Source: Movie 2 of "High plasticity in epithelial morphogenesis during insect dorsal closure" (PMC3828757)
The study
In dorsal closure the embryo's flanks come to cover its back, replacing extraembryonic tissue over the yolk. Tribolium has two such tissues: the serosa, an outer cover, and the amnion, joined to the embryo's flanks. The authors film closure in wild-type embryos and after RNAi against Tc-zen1, which removes serosal identity.

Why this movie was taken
It is the wild-type description, a tracked version of Movie 1. One embryo with ubiquitous nuclear GFP (grey; nuclei bright) is seen dorsal-laterally, anterior left, dorsal up. Serosal nuclei are larger and brighter than amniotic ones. Coloured circles and lines are tracks, one colour per nucleus; colours do not code tissue. Maximum-intensity projection, 65 µm stack, 25˚C. The clock runs from -56 to 800 min, with 0 at serosal rupture; frames are about 4 min apart by the clock (5 min in the methods table). The vitelline membrane autofluoresces; late photobleaching makes dorsal yolk granules more visible. Scale bar 100 µm.

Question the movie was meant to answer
How do individual serosal and amniotic cells move relative to their neighbours over this period?

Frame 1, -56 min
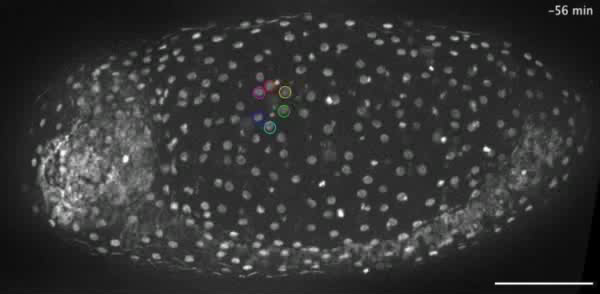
The serosa still encloses the entire egg about an hour before it ruptures. Its large nuclei are widely and fairly evenly spaced across the yolk, and in the close-up they also lie over the densely packed small nuclei of the head, as expected of a thin, stretched epithelium that has not yet opened. Beneath it, the embryo occupies the anterior pole, the ventral side and the posterior curve, leaving its back open over the yolk. The amnion should join the embryo's flanks, but I cannot separate its smaller, dimmer nuclei here from embryonic or serosal ones.

From other work on Tribolium, the serosa and amnion rupture near the head on the ventral side, then draw back dorsally as the serosa contracts. The amnion is carried over the yolk behind it, and the compacted serosa sinks inward as the flanks advance to close the back.

Tracking nuclei will show whether neighbours keep their positions, so that the tissue moves as a coherent sheet, or whether cells exchange places as it compacts. The six marked nuclei form a loose ring in the dorsolateral sheet. By their size, spacing and position they are probably all serosal, and their spacing is the baseline for later change. A single frame cannot show whether the sheet is already under tension.

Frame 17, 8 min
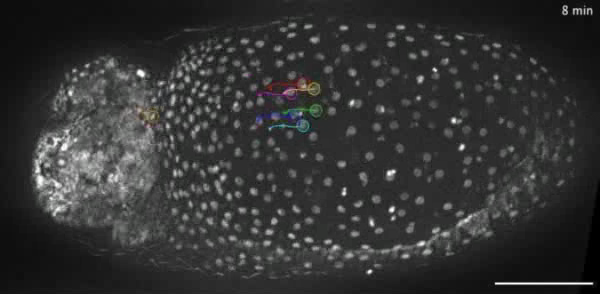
The serosa ruptures in this interval and peels off the head, releasing tension that had probably been building. For about 40 minutes little moves. Then, from about -12 min, serosal nuclei crowd toward the front of the yolk while the head draws back slightly from the anterior pole, as if squeezed by a contracting cover. After rupture the head bulges forward again, free of large nuclei. The retreating serosa packs into a dense collar behind it, and the egg's outline pinches in there. The tear itself is not visible here.

The six tracked serosal nuclei move posteriorly by about 30–35 µm, mostly after -4 min and fastest around 4–8 min. Their ring keeps its order and nearly its spacing, so neighbours travel together as a sheet. Compaction is so far strongest near the free edge, while posterior serosa stays sparse. Actomyosin contraction probably drives this, though myosin is not labelled.

One newly tracked small nucleus at the head–serosa border is probably amniotic, drawn along behind the serosal edge.

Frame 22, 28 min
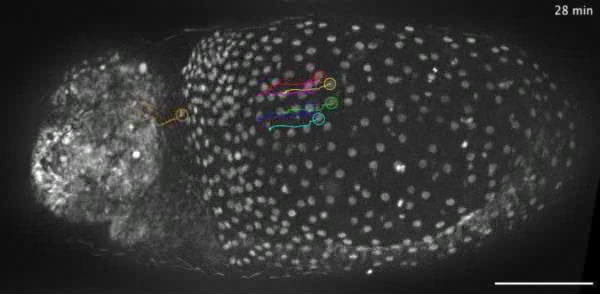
The serosa keeps drawing away from the head with its free edge leading, but in surges and not steadily. The six tracked nuclei slow from about 10 µm per 4 min just after rupture to 1 µm or less by 20 min, then speed up again to about 4–5 µm by 28 min. The edge retreats roughly 30 µm beside the tracked small nucleus but about 50 µm ventrally and less dorsally, so the opening widens mainly on the ventral side. This fits a ventral-anterior tear with the cover drawing up toward the back.

The six nuclei, further from the edge, move only about 17 µm in all and now drift slightly dorsally, still in the same order and spacing. The edge therefore gains on them, and the sheet compacts from front to back while neighbours stay neighbours. Edge nuclei look narrow and tightly packed, probably because their cells are being squeezed along the axis of contraction.

The tracked small nucleus moves about 30 µm, staying just ahead of the serosal edge. That strengthens its reading as amnion attached to, and pulled by, the serosa. The dim tissue uncovered behind the nearly stationary head is probably amnion over embryonic flank, which these nuclei alone cannot separate.

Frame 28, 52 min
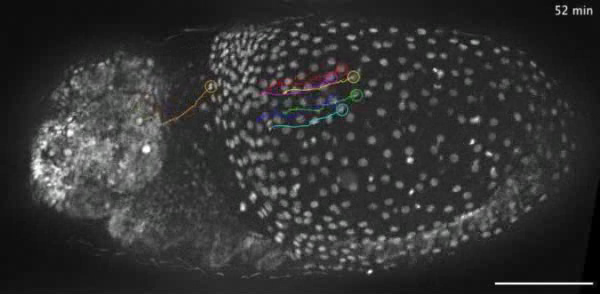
The contracting serosa now draws up toward the back as well as rearward, so its opening becomes oblique. Its ventral edge retreats about 70 µm, against roughly 25–30 µm dorsally, exposing bulging ventral tissue behind the head that is probably segments with their appendages. Nuclei pack most densely in the dorsal front collar, as expected if the ventral margin is free to swing up while the dorsal serosa gathers.

The six serosal nuclei move about 26 µm, now with a clear dorsal component, and they do so together in two surges, at about 32 min and 48–52 min, with little movement between. Withdrawal thus advances by repeated pulls about 20 min apart; in other Tribolium embryos, contraction waves likewise recur during membrane retraction (PMC12538966). Posterior serosa shifts only about 10 µm, so compaction is spreading back as a gradient. The ring keeps its order and nearly its spacing: nothing here suggests neighbour exchange in this patch.

The tracked edge nucleus travels about 40 µm, as far dorsally as rearward. It now looks as bright as adjoining serosal nuclei, so my amniotic assignment is less secure. Sparse, dim small nuclei in the uncovered flank are better candidates for amnion.

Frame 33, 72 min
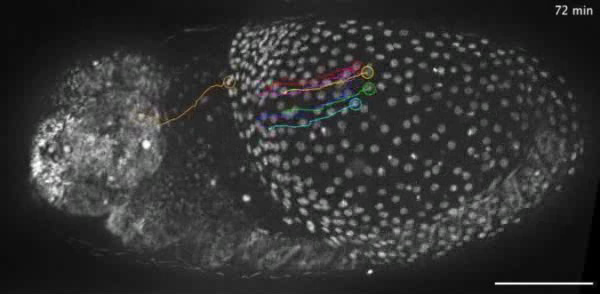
The serosa continues to contract along the same oblique course, somewhat more slowly than in the last interval. The free edge retreats about 20 µm dorsally and 50 µm or more ventrally, exposing more of the segmented embryo. Narrow nuclei still pack the margin, and crowding now spreads along the ventral serosa.

The six serosal nuclei each move about 15 µm rearward and dorsally, in unchanged order and at nearly constant spacing. The edge nucleus moves about 20 µm, so it gains only slightly on them. The dorsal sheet therefore now translates almost as one, with compaction probably resisted by the already crowded cells.

One small, very bright body near the ventral edge is left behind, rising about 10 µm while the margin passes it. It may be a dying cell or one lying in deeper tissue, so it does not show neighbour exchange.

Posteriorly, more embryonic tissue shows beneath the intact serosa, perhaps because the flank is rising or the embryo is rolling slightly.

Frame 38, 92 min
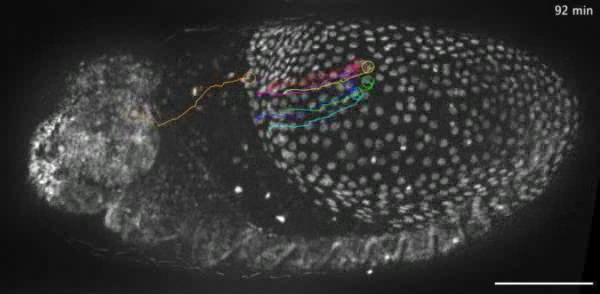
The serosa now contracts from several sides, converging on the back instead of only sweeping rearward. Its free edge still retreats about 20 µm beside the tracked edge nucleus. The six serosal nuclei, however, creep rearward until about 84 min, then stall and slip back slightly, ending 5–10 µm more dorsal. That edge-to-patch gap falls by about 20 µm, so compaction in the dorsal sheet has resumed.

Serosal nuclei crowd around the posterior pole from 84 min, probably drawn in from the hidden side. Their forward pull could balance the anterior contraction, although slight embryo rolling remains possible. The ventral edge rises roughly 35 µm, uncovering flank with clear segmental furrows.

The six nuclei keep their order, but the ring begins to narrow dorsoventrally: neighbours converge without visible exchange. Two more bright, compact bodies become conspicuous at the ventral edge and are left behind, perhaps dying cells shed there.

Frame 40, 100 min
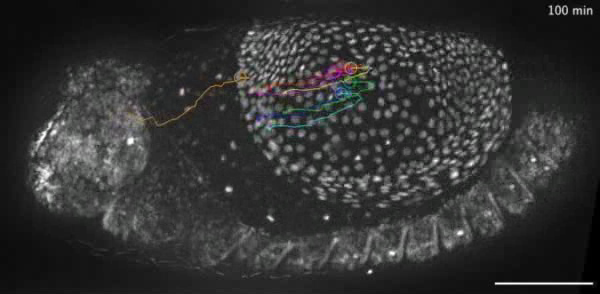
The serosa slips off the posterior pole in an abrupt recoil, uncovering the end of the abdomen. Its posterior margin moves forward about 65–70 µm in 8 min, far faster than the anterior edge has moved so far, and nuclei pile up behind that margin. The hidden edge probably came around the pole, where the egg tapers and resistance falls, releasing stored tension; sustained contraction may contribute.

The tracked patch moves forward about 17 µm, most of it in the last 4 min, while the anterior edge nucleus moves only about 9 µm. The patch therefore approaches both margins, and the serosa compacts lengthwise from both ends. No neighbour exchange is apparent, though overlapping tracks make this harder to judge.

The head also shifts forward about 7 µm, continuing a slow drift already under way, so displaced yolk may add to this movement but did not start it. Abdominal furrows stay nearly in place, favouring serosal pull over the embryo rolling I allowed earlier. The dark gap between serosa and abdomen is probably amnion-covered yolk, but no amniotic nuclei are resolved there.

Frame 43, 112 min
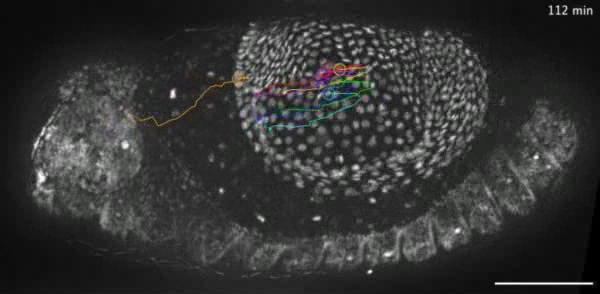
The serosa's posterior recoil is decaying into slower contraction. Its rear margin advances about 25 µm over the dorsal yolk, roughly 15 µm of that in the first 4 min and about 5 µm in each of the next two. This slowing fits release of stored tension, with crowding and probably yolk drag now resisting further movement.

Compaction travels forward from the posterior edge as a band. Nuclei behind the margin are narrow, closely packed and largely aligned with it, and by 112 min a sharp line separates them from the round, sparse central nuclei. That line may be a crease, but a projection cannot distinguish folding from a step in cell density.

The tracked patch moves forward about 12 µm and the anterior edge nucleus only about 3 µm, so the gap between them keeps closing without apparent neighbour exchange. The ventral margin rises about 10 µm. Small, dim nuclei emerging beyond the ventral and posterior edges are probably amniotic, the first such candidates behind the rear margin. The freed abdominal tip extends slightly dorsally.

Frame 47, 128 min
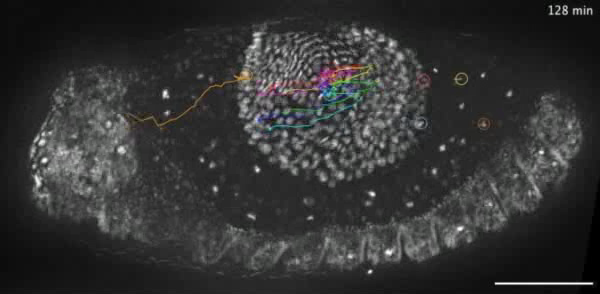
The serosa's rear margin snaps forward again, about 40 µm in 4 min and about 20 µm in the next 4, then nearly stalls by 124 min. My reading of a simple decay at 112 min was premature: either the contraction comes in pulses, or a snagged edge has come free on the hidden side. The abdominal flank jerks about 3–5 µm rearward at 116 min and again at 128 min, springing back after the first, so the snap belongs to a movement of the whole egg contents.

The packed posterior band travels forward almost intact, and the sparse central region in front of it shrinks. At 116 min a sharp cleft and a notch in the dorsal outline separate the two, as a fold would; medial folding of both withdrawing membranes is known in this species (PMC4786423), though overlap cannot be proved here. By 124 min that boundary fades and nuclei behind it become rounder and less aligned, as if stretch at the margin had relaxed. Anterodorsal nuclei instead narrow into curved rows, probably compressed between converging margins. The tracked patch shifts only about 1–5 µm forward, but its dorsal nuclei dip roughly 5–10 µm ventrally, drawing the ring closer without evident neighbour exchange.

Newly tracked small nuclei over the uncovered posterior yolk stay put or drift slightly rearward. If amniotic, they are not being pulled along with the serosa; some scattered bright ones could be yolk nuclei.

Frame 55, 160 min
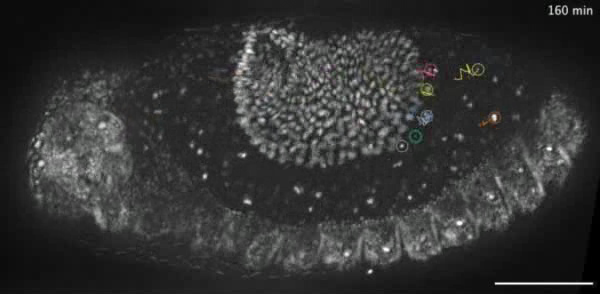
The serosa has stopped shortening lengthwise and now contracts toward the dorsal midline, while the whole embryo begins to twitch in rhythm. Its front and rear margins end within about 5–10 µm of where they began, whereas the ventral margin rises about 15–20 µm, mostly after 144 min. Nuclei that were sparse and round become narrower and more closely packed across the patch, so compaction is now nearly uniform instead of graded from the edges.

At 144 and 160 min, as at 128 min, the flank jerks about 3–5 µm rearward; after the first two it springs back by the next frame. The dorsal serosa dips at the same moments, by about 10 µm at 160 min, so the sagging outline is a brief, reversible deformation and not the start of sinking. Contraction waves about as regular are known in these membranes from other work (PMC12538966), but embryonic muscle could also drive them.

The curved nuclear rows break up and a nucleus-poor pit opens behind the bright front rim from about 148 min; it outlasts single twitches and is probably a local buckle.

The serosal tracks have ended, so neighbour exchange is no longer testable there. Small, probably amniotic nuclei beside the rear margin stay near it, while two farther back drift about 10–15 µm rearward. Either the amnion between them stretches, or the distant ones are yolk nuclei.

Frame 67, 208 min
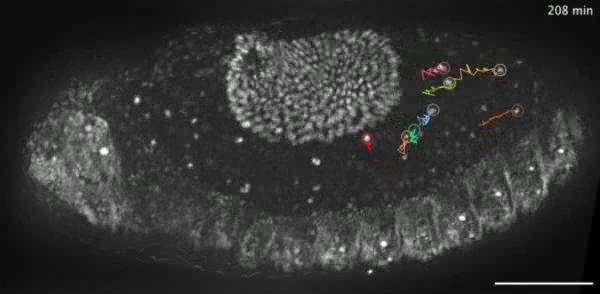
The serosa keeps shrinking as a compact dorsal patch, now lengthwise again, so the stop I saw by 160 min was only a pause. Its ventral margin rises about 20 µm, while its rear margin draws forward by roughly 15–20 µm, gradually between twitches. Its nuclei crowd further, with dorsal ones narrow and fanning out around a focus, as expected from near-uniform contraction. The anterior pit persists.

The twitch recurs at 176, 192 and 204–208 min, about every 12–16 min: the flank jerks rearward a few micrometres, the dorsal serosa sags by about 10 µm, and both recover within a frame or two. The recurring sag is therefore part of a rhythmic contraction.

The small tracked nuclei no longer follow the rear margin. The five dorsal and posterior ones move about 7–25 µm rearward, the two most ventrolateral 6–11 µm dorsally, and their order is kept. If they are amniotic, amnion next to the serosa is stretching; yolk nuclei remain possible. Abdominal furrows drift 5–10 µm rearward, explaining part of this. The newly tracked bright nucleus starts at the serosal edge and is left just outside; it is probably an amniotic nucleus at the junction, though a dying cell is possible.

The dorsal border of the flank's dense small nuclei climbs about 10–12 µm, so the epidermis is beginning to spread over the yolk.

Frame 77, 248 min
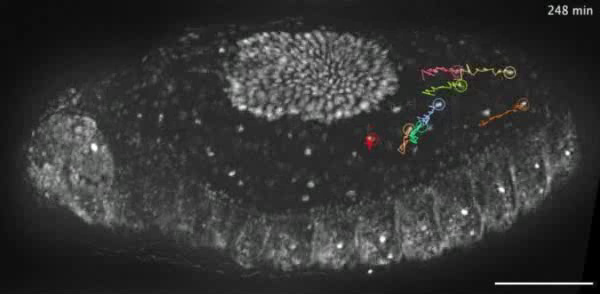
The serosa now contracts almost entirely across its dorsoventral axis, becoming a flatter oval. Its ventral margin rises about 20 µm, whereas front and rear margins end near where they began. Crowding intensifies, with narrow nuclei radiating from a more obvious focus. Bright nuclei line the ventral rim, possibly because the edge is thickening or starting to curl. The anterior pit fills in by about 240 min, so it was a transient buckle.

The rhythmic twitch continues at about 220, 236 and 248 min. Each time the flank and the serosa's rear margin jog rearward, the margin by roughly 10 µm, and recoil in the next frame or two. The back-and-forth of that margin is therefore periodic, and net contraction shows only between twitches.

The small tracked nuclei keep their order. The dorsal ones drift about 10–15 µm rearward; those nearer the flank move about 7–9 µm, partly or mainly dorsally. Amnion beside the serosa would therefore still be stretching, if these nuclei are amniotic. The tracked bright nucleus barely moves and dims as the margin leaves it; a change of focus is the simplest reading, though cell death is possible.

The flank border climbs roughly another 10 µm toward the back, while landmarks lower on the flank scarcely rise, so the epidermis is widening at its dorsal edge.

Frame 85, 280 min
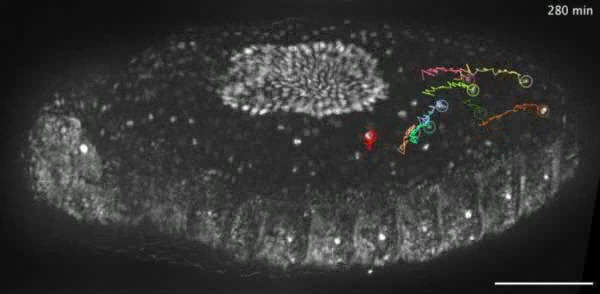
The serosa continues narrowing across its dorsoventral axis, now from both sides. Its ventral margin rises about 6 µm while its far margin comes down by roughly 10 µm, bringing small, probably amniotic nuclei into view beyond it. Its length changes little: the edges jog rearward with twitches at about 264 and 276 min and recoil. These now come about every 12–14 min, slightly faster than before. Narrow nuclei still radiate from a focus, consistent with contraction across the whole disc.

The head shifts forward about 10 µm and posterior abdominal landmarks move rearward and ventrally by 5–14 µm, while the middle flank rises slightly and its dorsal border gains another 3–6 µm. Simple rolling would not explain these opposed movements; the embryo may be lengthening or bending.

The dorsal tracked nuclei follow the posterior abdomen, moving 13–21 µm, whereas those nearer the serosa move only about 3–8 µm. Order is kept, so amnion probably stretches between serosa and abdomen, though yolk nuclei remain possible.

The tracked bright nucleus brightens again, so its earlier dimming probably came from a change in depth.

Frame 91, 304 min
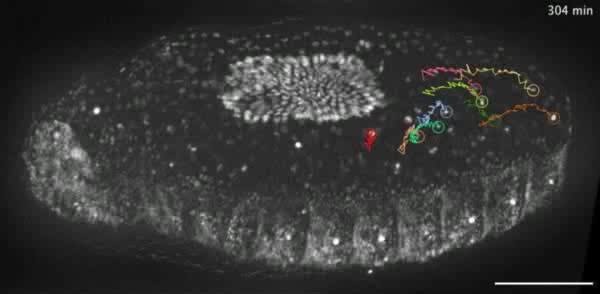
The serosa keeps narrowing across its dorsoventral axis, but the whole dorsal cover also shifts ventrally in this view. Its far margin comes down about 13 µm and its near margin about 7 µm, so net narrowing is only about 6 µm, with little change in length. More rows of small, probably amniotic nuclei appear beyond the far edge. The shift is progressive and accelerates slightly after 288 min. The far-margin descent at 280 min may therefore have been partly rolling, not just contraction from both sides.

Rigid rolling does not explain everything: the posterior abdomen moves about 5–6 µm ventrally and slightly rearward, the middle flank hardly moves, and the tracked bright body rises about 3 µm. The embryo may be twisting or bending.

The posterior dorsal nuclei move 12–16 µm rearward and ventrally, while those nearer the serosa move 6–9 µm, still in order. Continued separation favours stretching of amnion, if these are amniotic nuclei.

A dim, nucleus-poor hollow inside the bright anteroventral rim becomes clearer, perhaps local buckling; sinking cannot be judged. The flanks have not advanced.

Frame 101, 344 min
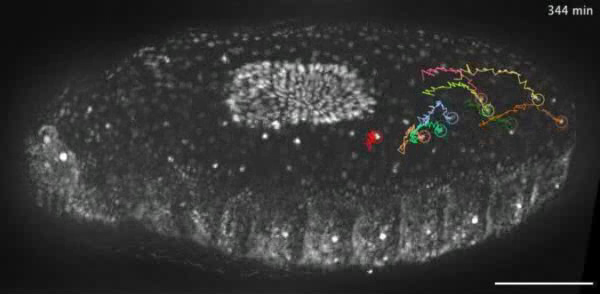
The serosa resumes shortening along its length, so the width-only narrowing I described after 248 min was a phase. Its rear margin moves steadily forward about 10 µm and its front margin back by up to 5 µm, while its net width falls only about 3 µm. Both side margins keep sliding ventrally, but more slowly than before, so rolling or twisting is subsiding rather than finished. The rhythmic twitch also weakens: flank jerks shrink to about 1–2 µm, the last clear one at about 340 min.

The tracked small nuclei still move rearward, mostly by 5–13 µm, in order. The gap from the serosal rear edge to the nearest ones widens by about 12 µm, consistent with stretching amnion. One nucleus moves about 17 µm and draws away from its neighbours, so it may lie in another layer, perhaps yolk.

Several bright bodies lie just outside the ventral rim. At least two were already there at 304 min, so they are more likely bright amniotic nuclei that the rim slides toward than freshly shed, dying cells. The anteroventral hollow persists without clearly deepening. The middle flank rises only about 3 µm, so its advance over the yolk has almost paused.

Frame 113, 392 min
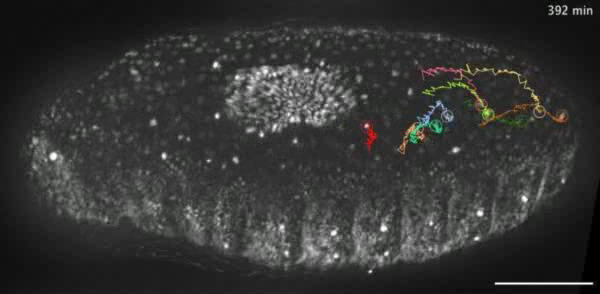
The serosa now shortens from its rear. Its rear margin advances about 20 µm at a fairly even pace, while its front edge stays put. The ventral rim becomes irregular: its middle bends inward, while its anterior part drops about 6 µm. The disc is therefore deforming unevenly, perhaps buckling, although the dim anterior hollow shows no clear deepening. The rhythmic twitch has died away: no flank jerk stands out after about 360 min.

The tracked bright nucleus reverses course, moving about 11 µm forward and 12 µm dorsally. The nearest tracked small nuclei shift about 5 µm the same way, whereas one near the tail moves about 12 µm ventrally. The tissue beside the serosa is probably now being pulled along with it, and the bright nucleus moves as part of that tissue, as an amniotic nucleus should.

Flank landmarks rise about 6–8 µm while the serosa's far margin comes down about 3 µm, and the flank's dorsal border climbs by about 4–10 µm. These opposed movements are hard to explain by rolling alone, so flank advance has resumed. The head moves forward about 10 µm and some posterior landmarks about 5 µm rearward, consistent with embryo lengthening.

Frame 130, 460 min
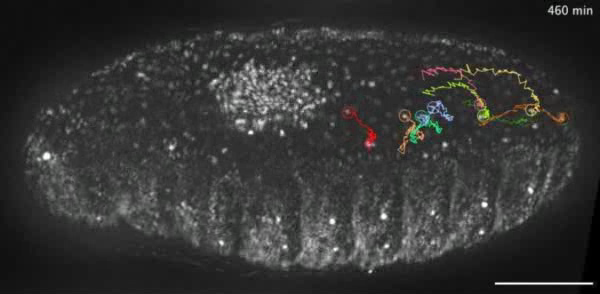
The serosa becomes a shorter, rounder disc and shifts forward as a whole. Its rear margin advances about 30 µm and its front about 12–15 µm, much of the latter after 448 min, while its width barely changes. Contraction alone should draw the front backward, so tissue ahead is probably pulling, or yolk is flowing forward. The radial array of narrow nuclei gives way to rounder, less aligned ones, perhaps as cells tilt, round up or buckle; inward sinking cannot be judged.

Behind the disc, the tracked bright nucleus moves about 23 µm forward and dorsally, the next small nuclei roughly 15–20 µm, and those near the tail 0–8 µm. Order is kept and displacement falls with distance, the expected pattern if amnion attached to the serosa is being pulled and stretched. This favours an amniotic identity over freely drifting yolk nuclei.

Flank landmarks rise about 6–12 µm and the flank's dorsal border roughly 10–15 µm, while the serosa's ventral margin stays nearly put. The strip of exposed amnion between them therefore narrows, to roughly 35 µm beside the disc. Closure is now progressing on this side, with only a small contribution from rolling likely.

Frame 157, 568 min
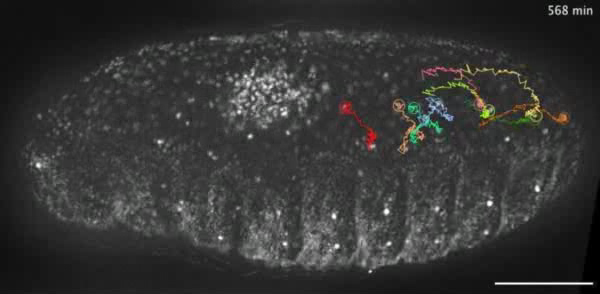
The serosa keeps shrinking into a smaller disc, but the forward shift I described at 460 min has stopped: its front edge now reverses and retreats about 10–15 µm, mostly by about 540 min. Its rear advances a similar or smaller amount, and its ventral margin draws up about 5–10 µm from bright bodies that had lain at the rim and barely move. Serosal nuclei become rounder and clumped, with dark gaps between them, rather than uniformly denser. As the disc shrinks, some cells have probably stacked up or begun sinking below the surface, although photobleaching could hide dim nuclei and the projection gives no depth.

Behind the disc, the tracked bright nucleus slows to about 6 µm, whereas the next small nuclei move about 12–14 µm, mainly dorsally, and those near the tail 0–7 µm in mixed directions. If amniotic, this tissue is now being drawn toward the midline more than forward.

Middle flank landmarks rise only about 2–5 µm and posterior ones drift slightly rearward. The flank's dorsal border gains a further 5–8 µm and levels off by about 540 min, with the serosa and a strip of amnion still uncovered.

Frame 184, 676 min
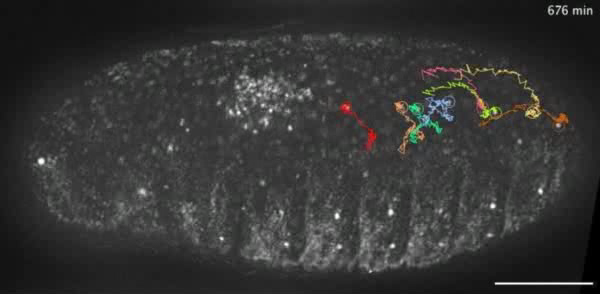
The serosa has nearly stopped shrinking in outline and is now reorganising internally. Its front edge stays within a few micrometres and its rear edge as a narrow projection, while the rear-ventral sector between projection and rim loses its nuclei, mostly by 624 min. The ventral rim then breaks into small groups and short rows separated by dark gaps, and the two bright bodies outside it move only about 4–5 µm, mainly dorsally. Some serosal cells have probably sunk or piled up, as in the dorsal organ known from other work. Death or bleaching could also remove nuclei from view, and depth is not resolved.

The tracked bright body and nearest small nuclei move no more than about 3 µm, in order, so the dorsal pull described at 568 min has relaxed or is balanced. Farther back, nuclei shift about 5–10 µm in mixed directions.

Flank landmarks drift 3–5 µm rearward without rising, and the head draws back similarly. Flank advance has therefore paused, with the back still open.

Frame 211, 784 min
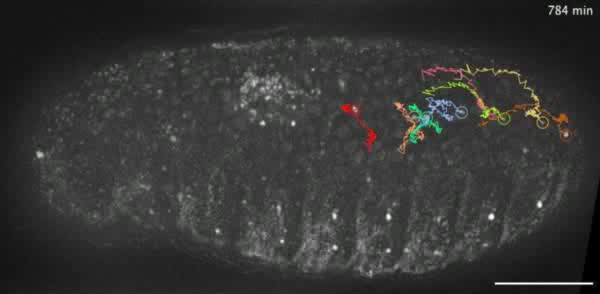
The serosa condenses into a smaller, dimmer clump. Its front edge draws back about 5–10 µm, and its rear projection fades into scattered nuclei. Two nuclei beside the ventral rim stay bright while the clump blurs, but they are the same bodies that lay just outside it at 676 min, so they are probably amniotic. Their persistence argues against a simple loss of focus in this area, yet the general dimming fits photobleaching. Serosal cells may be sinking or being lost beneath the surface; the projection cannot decide.

Meanwhile the whole embryo seems to pivot slowly within its vitelline membrane, which itself stays put. The head and anterior flank rise about 7 µm, the middle flank hardly moves, and the posterior abdomen drops 11–14 µm, as steadily as a near-rigid tilt would produce.

The tracked small nuclei move 9–19 µm rearward and ventrally, in order. Much of this is the pivot, but their rearward motion slightly exceeds it, so amnion may be relaxing or flowing back after the earlier pull; underlying yolk flow is an alternative. Once the tilt is allowed for, the flanks show no clear advance, and closure is not seen to finish.

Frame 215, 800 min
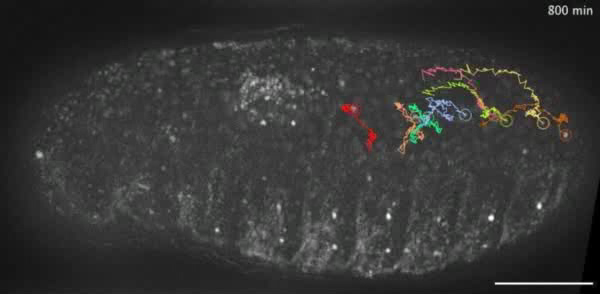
The system is nearly static over these last 16 minutes. The serosal clump keeps its outline, so any further sinking is too slow to detect here, and the two bright, probably amniotic nuclei beside its ventral rim also stay put. The slow tilt of the embryo may continue, since posterior abdominal landmarks drop about 1 µm, but that is close to flicker. The flanks do not advance, and the back is still open when the record ends.

The small, probably amniotic nuclei between serosa and tail shift about 2–5 µm rearward and ventrally, while those nearest the tail move about 1–2 µm. They slightly close on each other, as expected if the previously stretched amnion is relaxing, though yolk flow could do the same.

Across the movie, the tracked serosal patch held its order while it could be followed, and the posterior nuclei mostly did too. Coherent sheet deformation therefore explains most of the movement; the final clumped serosa, untracked, could still hide rearrangement.

